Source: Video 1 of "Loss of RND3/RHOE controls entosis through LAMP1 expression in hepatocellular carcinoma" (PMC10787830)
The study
The authors work on cultured human liver cancer (hepatocellular carcinoma) cells and on Rnd3 (also called RhoE), an atypical Rho GTPase family protein that negatively regulates the RhoA/ROCK pathway. They lower Rnd3 levels and examine how the cells behave, including how neighbouring cells interact.

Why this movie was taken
It is the live-imaging part of the description of cells after Rnd3 silencing. Hep3B cells stably express H2B-GFP (shown in yellow, marks nuclei) and LifeAct-mRuby (shown in cyan, marks F-actin) and were transfected with an siRNA against Rnd3. Single panel, spinning-disk confocal microscopy at 37 °C and 5% CO2. The printed clock runs from 00:00 to 48:20, read as hours:minutes. The methods give one image every 2 h for 48 h, but the file has only 15 frames, so the step between frames should be read from the clock. Scale bar 28 µm. No control cells are shown in this file.

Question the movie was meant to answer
How do neighbouring Rnd3-silenced cells, their nuclei and their actin change over about two days?

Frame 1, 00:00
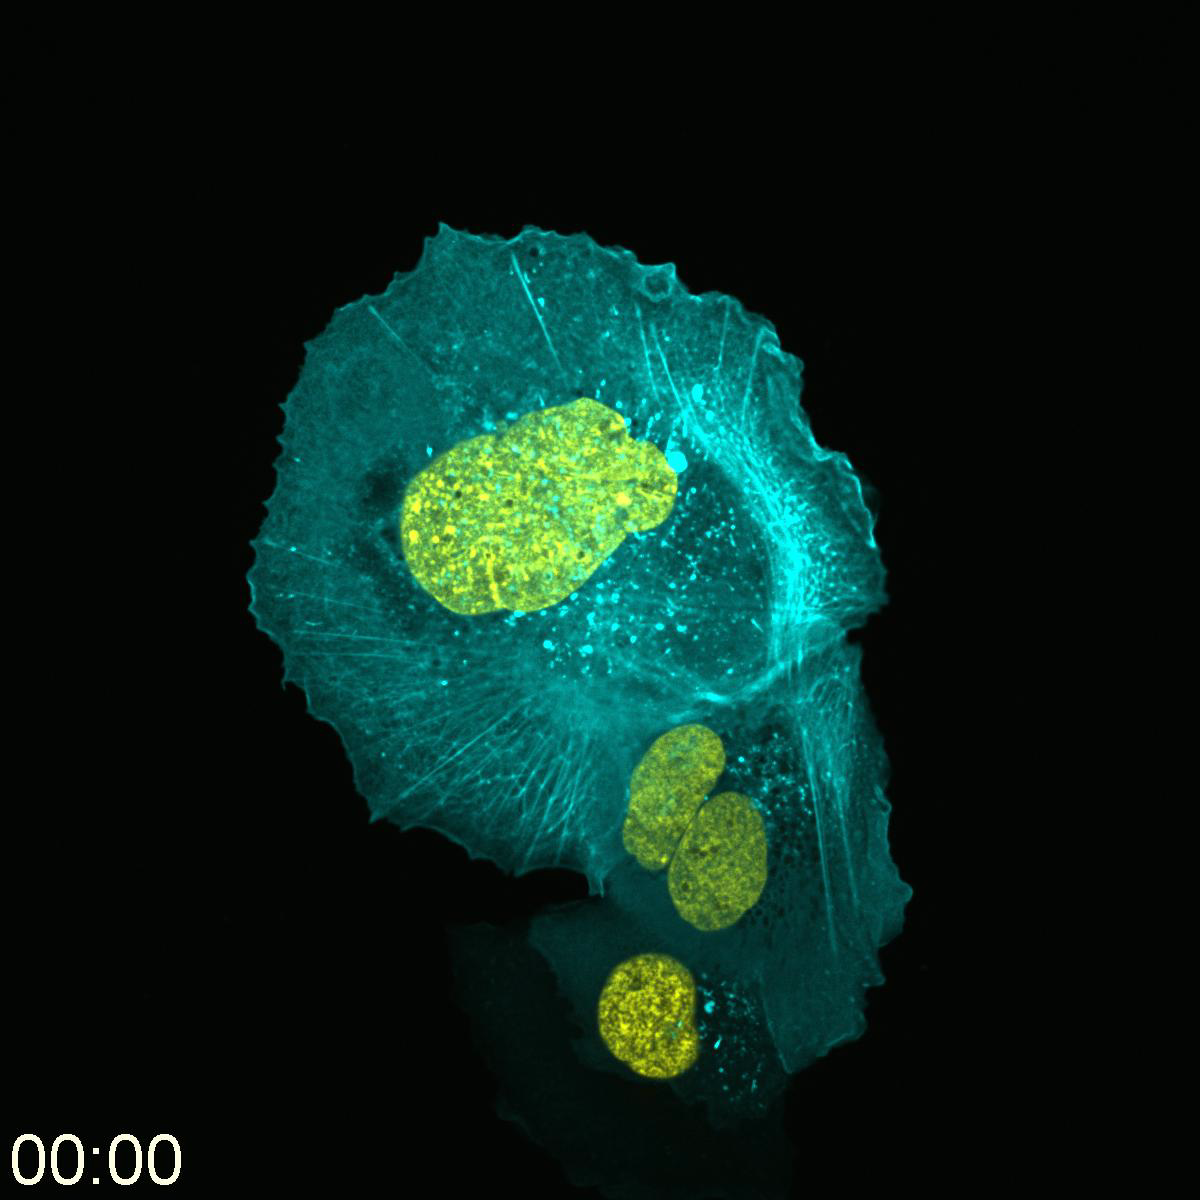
These Hep3B cells form a small island of touching, partly overlapping cells, where the actin cortex of each cell sets its tension, spreading and grip on its neighbours. RhoA, acting through ROCK, activates myosin II and stabilises contractile actin bundles. Rnd3 normally restrains that pathway, so silencing it should favour contractility, and the movie asks how that alters contacts, nuclei and actin over two days.

At the start, the cells are well spread and in interphase: H2B-GFP shows textured chromatin inside smooth-edged nuclei, with no mitotic chromosomes. The largest cell holds one huge, lobed nucleus, about four times the area of each of the others, probably polyploid after earlier failed division. Beside it, two nuclei lie pressed together in one binucleate cell, whose moderately bright outline can be followed and whose stress fibres run along its free side. That cell overlaps a third, which has a single nucleus and expresses little LifeAct-mRuby, so its dimness need not mean it has less actin.

In the giant cell, LifeAct marks radial fibres, a scalloped adherent edge and a thick curved bundle around an actin-poor area beside the nucleus. That bundle suggests tension, and the area could be thin cytoplasm, a vacuole or a neighbour's overlap. No cell is clearly inside another. Without controls, none of this can yet be attributed to Rnd3 loss.

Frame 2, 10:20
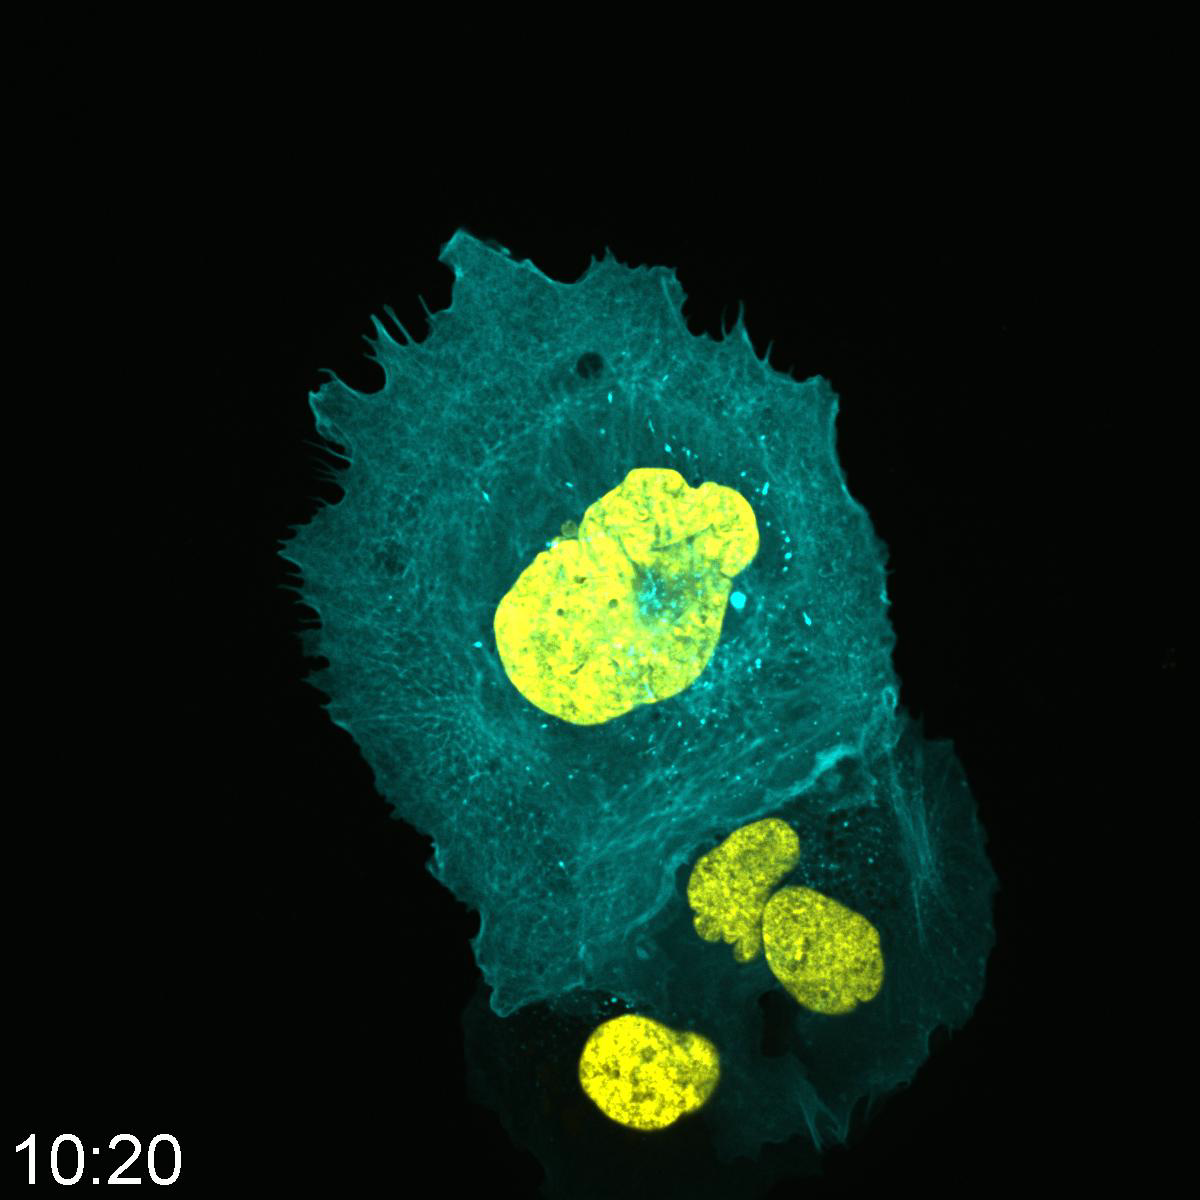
The giant cell has redistributed its actin rather than simply losing it. The curved bundle and most radial fibres are gone and a fine meshwork fills the former actin-poor area, which argues against a stable vacuole or engulfed neighbour there. Yet fibres now run alongside a LifeAct-rich border facing the binucleate neighbour, and that neighbour keeps its own stress fibres. Bundled actin has thus thinned in one place and gathered at the contact, so LifeAct alone cannot say whether contractility rose or fell. Spikes along the giant cell's free edge look like retraction fibres, while its opposite margin has reached the dim neighbour.

Its nucleus, already lobed, is now deeply folded around a hollow holding actin-rich puncta. Probably the envelope has gone slack as nearby cables thinned, or a perinuclear vesicle cluster is indenting it. A small, faint H2B-positive body, perhaps a bleb or micronucleus, sits in the same notch as at 00:00 and the same lobes can be recognised, which makes an unseen mitosis during these ten hours less likely.

The paired nuclei remain together, supporting one binucleate cell; one has become lobulated. They lie about 63 µm from the giant nucleus, centre to centre, exactly as at the start, so neither cell has begun to enter the other.

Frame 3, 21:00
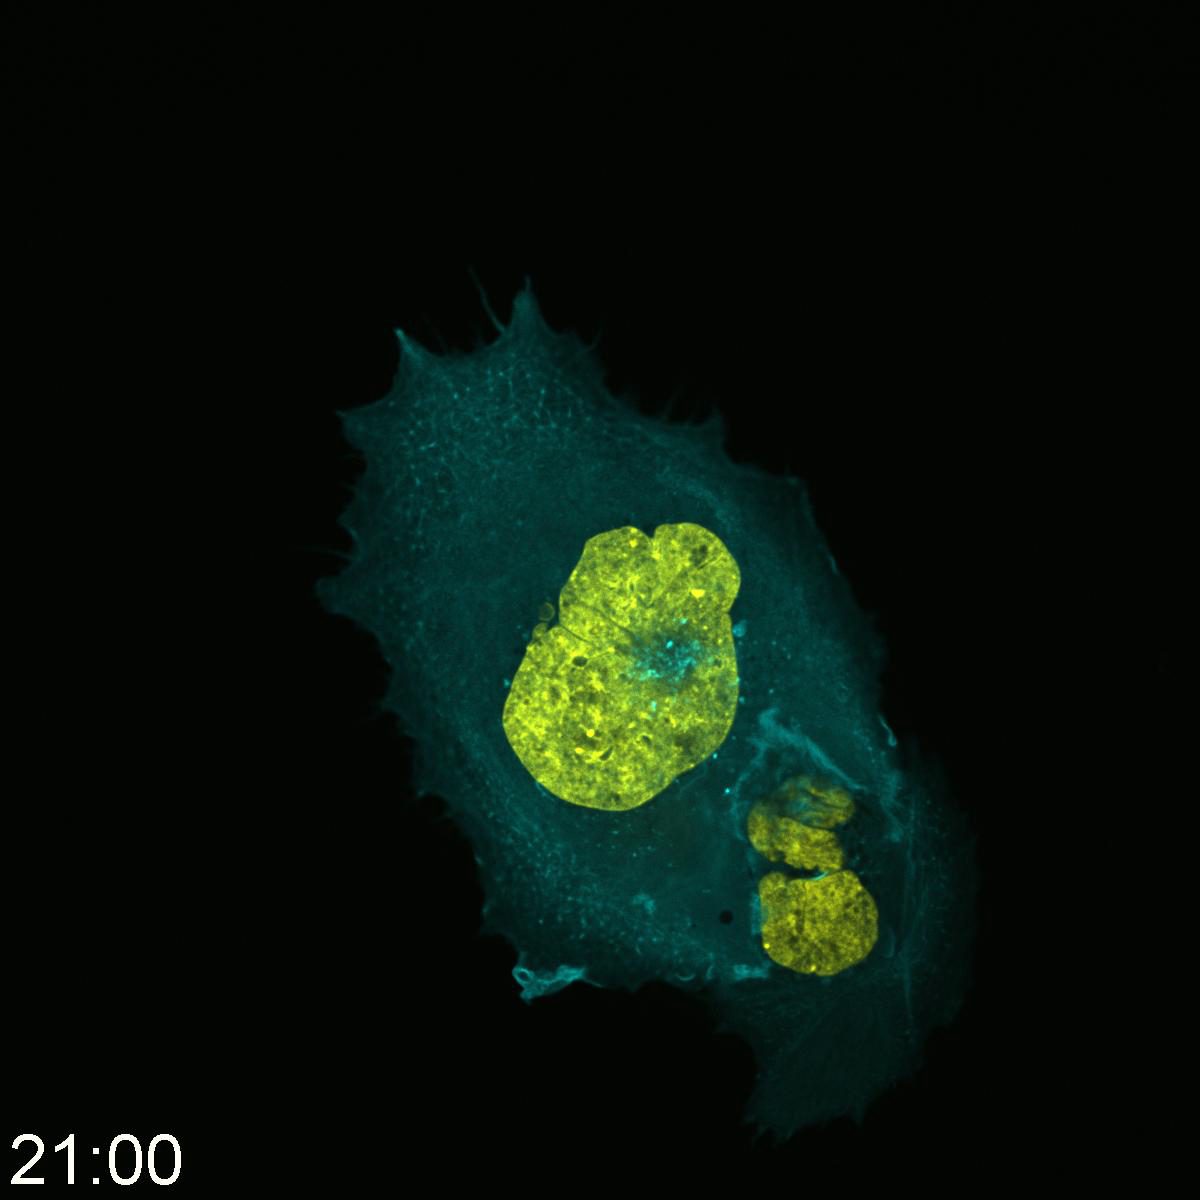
The giant cell and its binucleate neighbour have moved into deeper contact, with the paired nuclei now set into a pocket in the giant cell's margin. A ragged LifeAct-rich border caps the upper nucleus and continues beside the lower one, while the neighbour's faint cytoplasm still extends outside. This could be partial enclosure, as in early entosis, where a contractile cell pushes into its neighbour, but simple overlap would look similar, so internalisation is not established.

The upper nucleus is smaller in outline and sharply folded, probably squeezed within the pocket, though early damage is possible. The single-nucleus neighbour is gone; it may have migrated away, detached or died during the unseen hours.

The giant cell has drawn in its free edge, and puncta replace much of its meshwork; both markers are dimmer, so lower LifeAct signal need not mean actin loss. Its folded nucleus, central hollow and small H2B-positive bodies persist, making these durable deformities rather than brief slackening.

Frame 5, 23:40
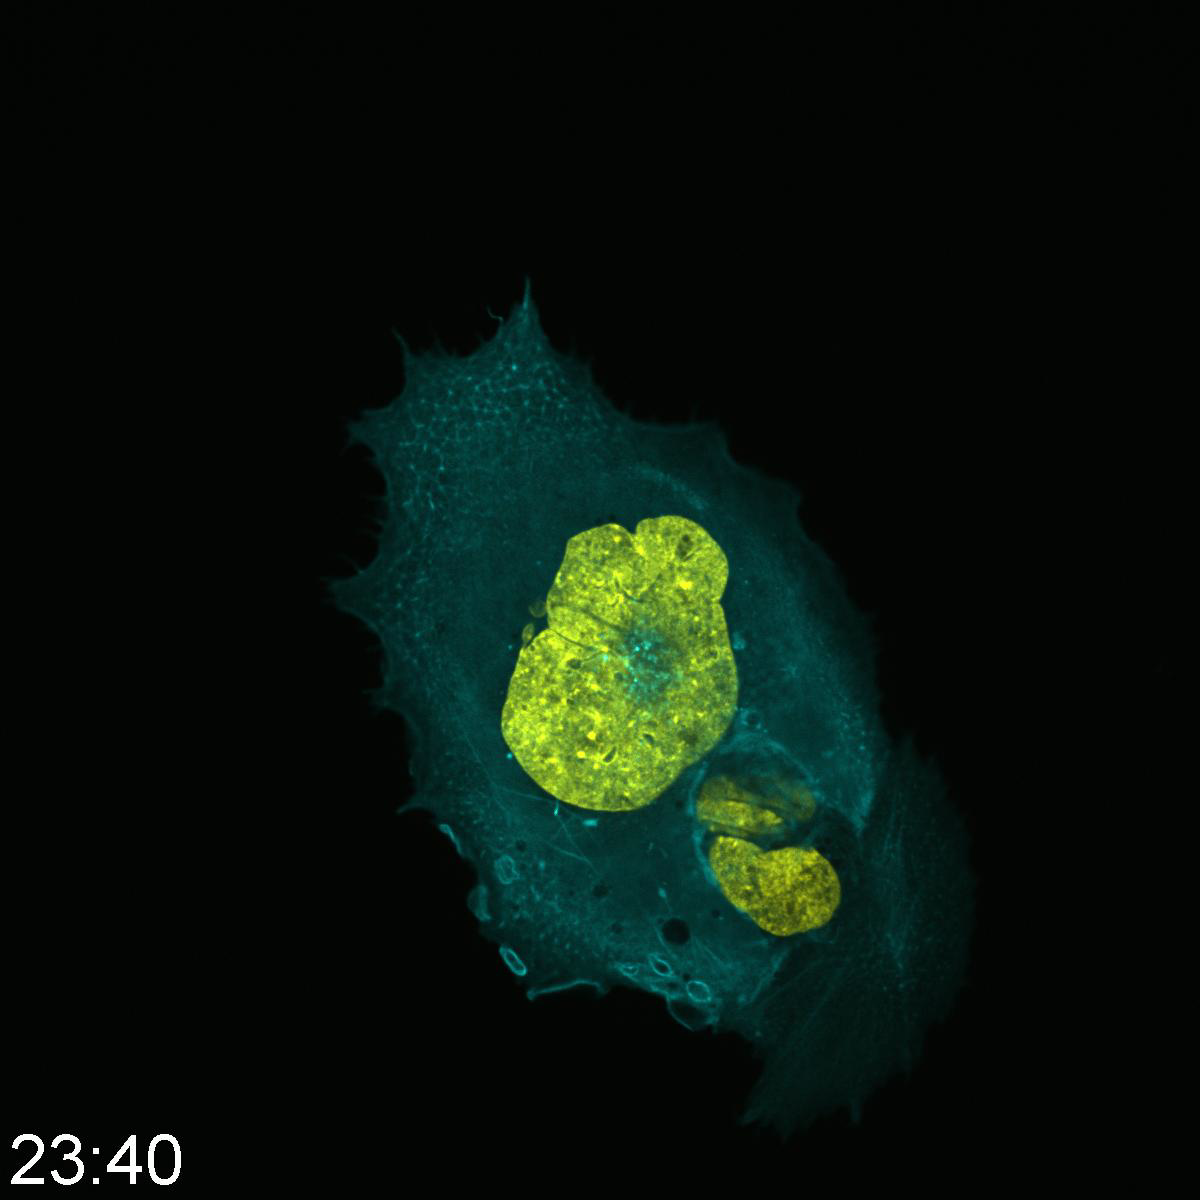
The binucleate neighbour is pushing, or being drawn, deeper into the giant cell's territory. Its paired nuclei have shifted together toward the almost stationary giant nucleus, and the ragged LifeAct border has smoothed into a rounded arc close around them. The lower nucleus has become elongated and notched, which suggests compression. The upper one is blurred and dimmer on one side, so it may be tilting out of the focal plane. The neighbour's fibrous cytoplasm still spreads outside, so any enclosure is partial. Myosin-driven invasion would fit, but so would nuclear movement within a cell lying above or below the giant one.

Meanwhile, the giant cell's lower edge turned strongly protrusive: long ruffles at 22:40 gave way by 23:40 to LifeAct-lined rings, with larger signal-free vacuoles nearby. This is probably macropinocytosis, in which ruffles close around fluid, an activity usually driven by Rac and PI3K. These small rings contain no H2B and are separate from the pocket around the neighbour.

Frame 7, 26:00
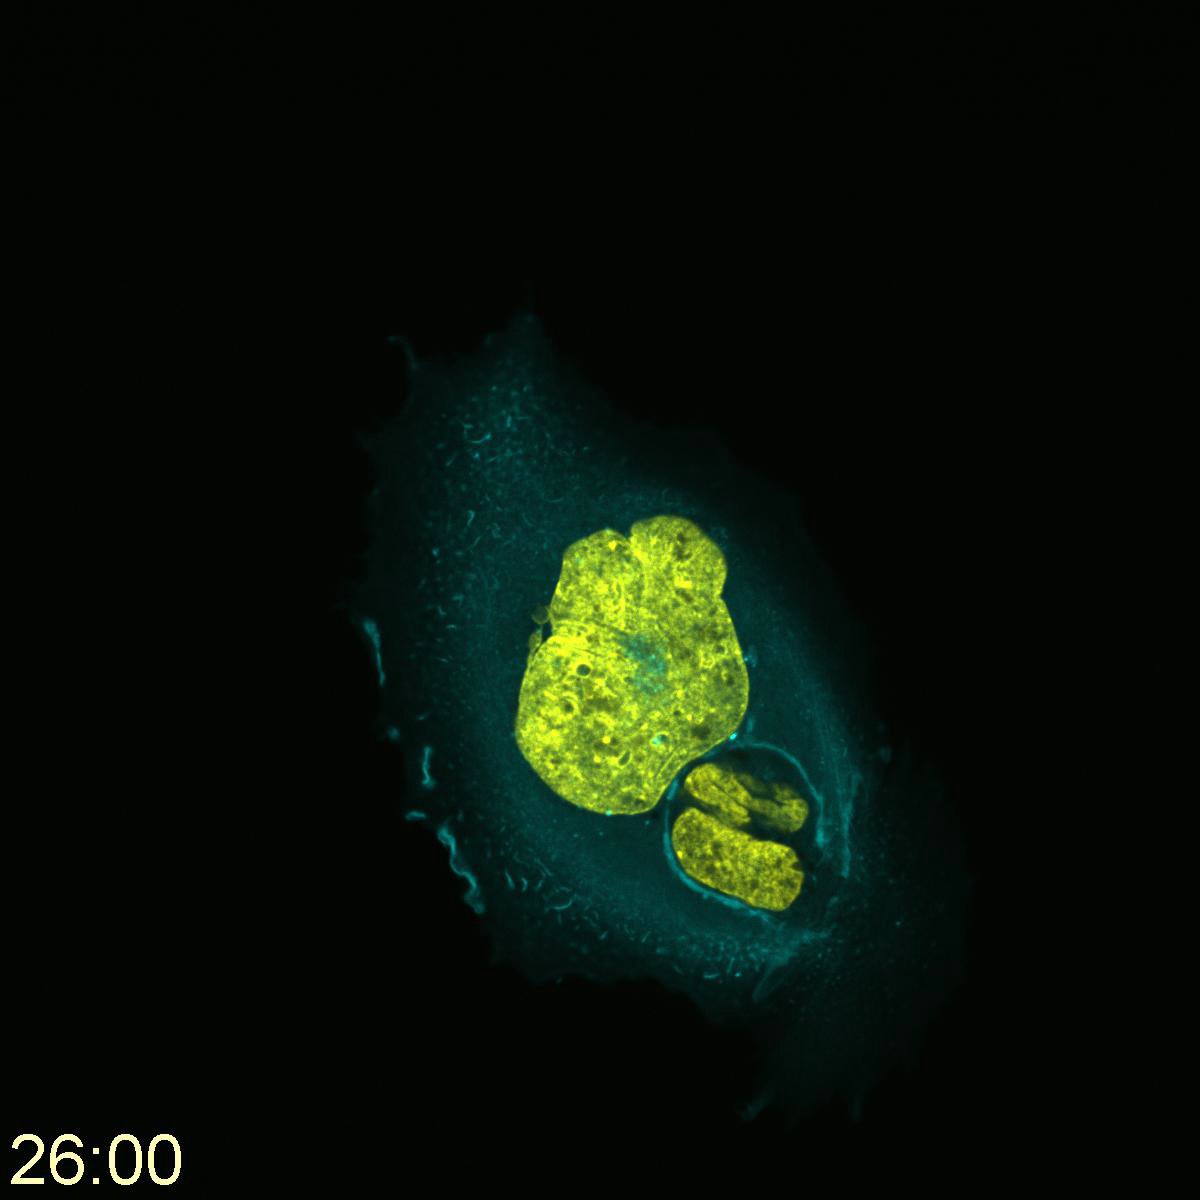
The neighbour's nucleus-containing body is now lodged in a deep cup in the giant cell. A smooth LifeAct-rich rim curves around both paired nuclei, and they have moved closer to the giant nucleus, whose facing side has gone from nearly straight to concave and creased. That dent implies real pressure between the cells, making passive overlap less likely. The cup still opens toward the neighbour's faint outer cytoplasm, so enclosure remains incomplete. In entosis, actomyosin in the invading cell drives such entry, but the rim could belong to either cell's cortex.

The lower nucleus has lost its notch and become blocky, while the upper is bent into narrow lobes. Both keep textured chromatin, so deformation fits better than death.

The giant cell's macropinosome-like rings disappeared by 24:40 as edge ruffling continued, and its vacuoles were no longer visible by 26:00. Short curved LifeAct ridges, probably dorsal microvilli or small ruffles, suggest a higher focal plane, so lost basal fibres or vacuoles need not mean disassembly.

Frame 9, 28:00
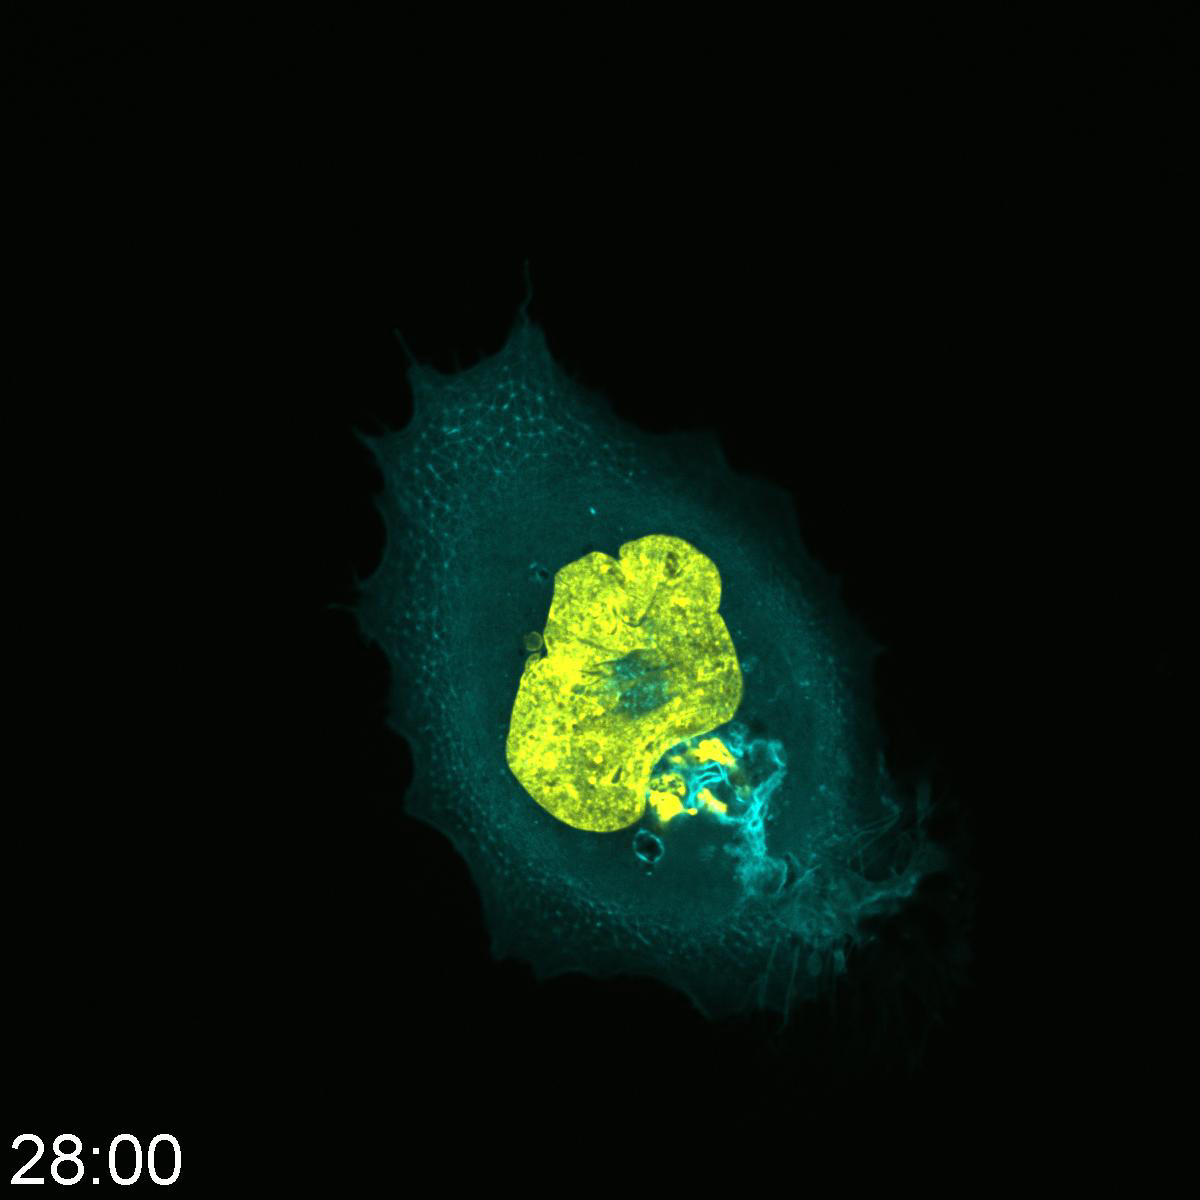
The binucleate neighbour is dying inside the giant cell's cup. By 27:40 its nuclei had shrunk, their H2B-GFP chromatin had clumped, and signal-free gaps partly separated its rounded body from the giant cell's cytoplasm. The nuclei had also come about 9 µm closer to the giant nucleus, and the spread cytoplasm had collapsed toward the cup, leaving retraction fibres. That could be a last pull of active entry or the collapse of a dying cell. Only 20 minutes later both nuclei were bright, irregular fragments among tangled LifeAct-rich strands. Mitotic entry also condenses chromatin, but this disorderly breakup argues against it. Apoptosis would fit, since caspases condense chromatin and, by activating ROCK1, drive contraction that tears nuclei apart. In other entotic cells, however, lysosomal killing predominates and apoptosis is the alternative (PMC7822940); neither caspases nor lysosomes are labelled here, so the mode of death is open.

A strand of actin still joins the remains to the collapsed cytoplasm outside, so death probably began before complete enclosure. The giant cell survives: its chromatin stays textured, its nuclear dent has deepened, and its cytoplasm occupies part of the former cup. Its ruffles have given way to a scalloped edge and a peripheral LifeAct network. A new LifeAct-lined vesicle without H2B could be a macropinosome or engulfed debris.

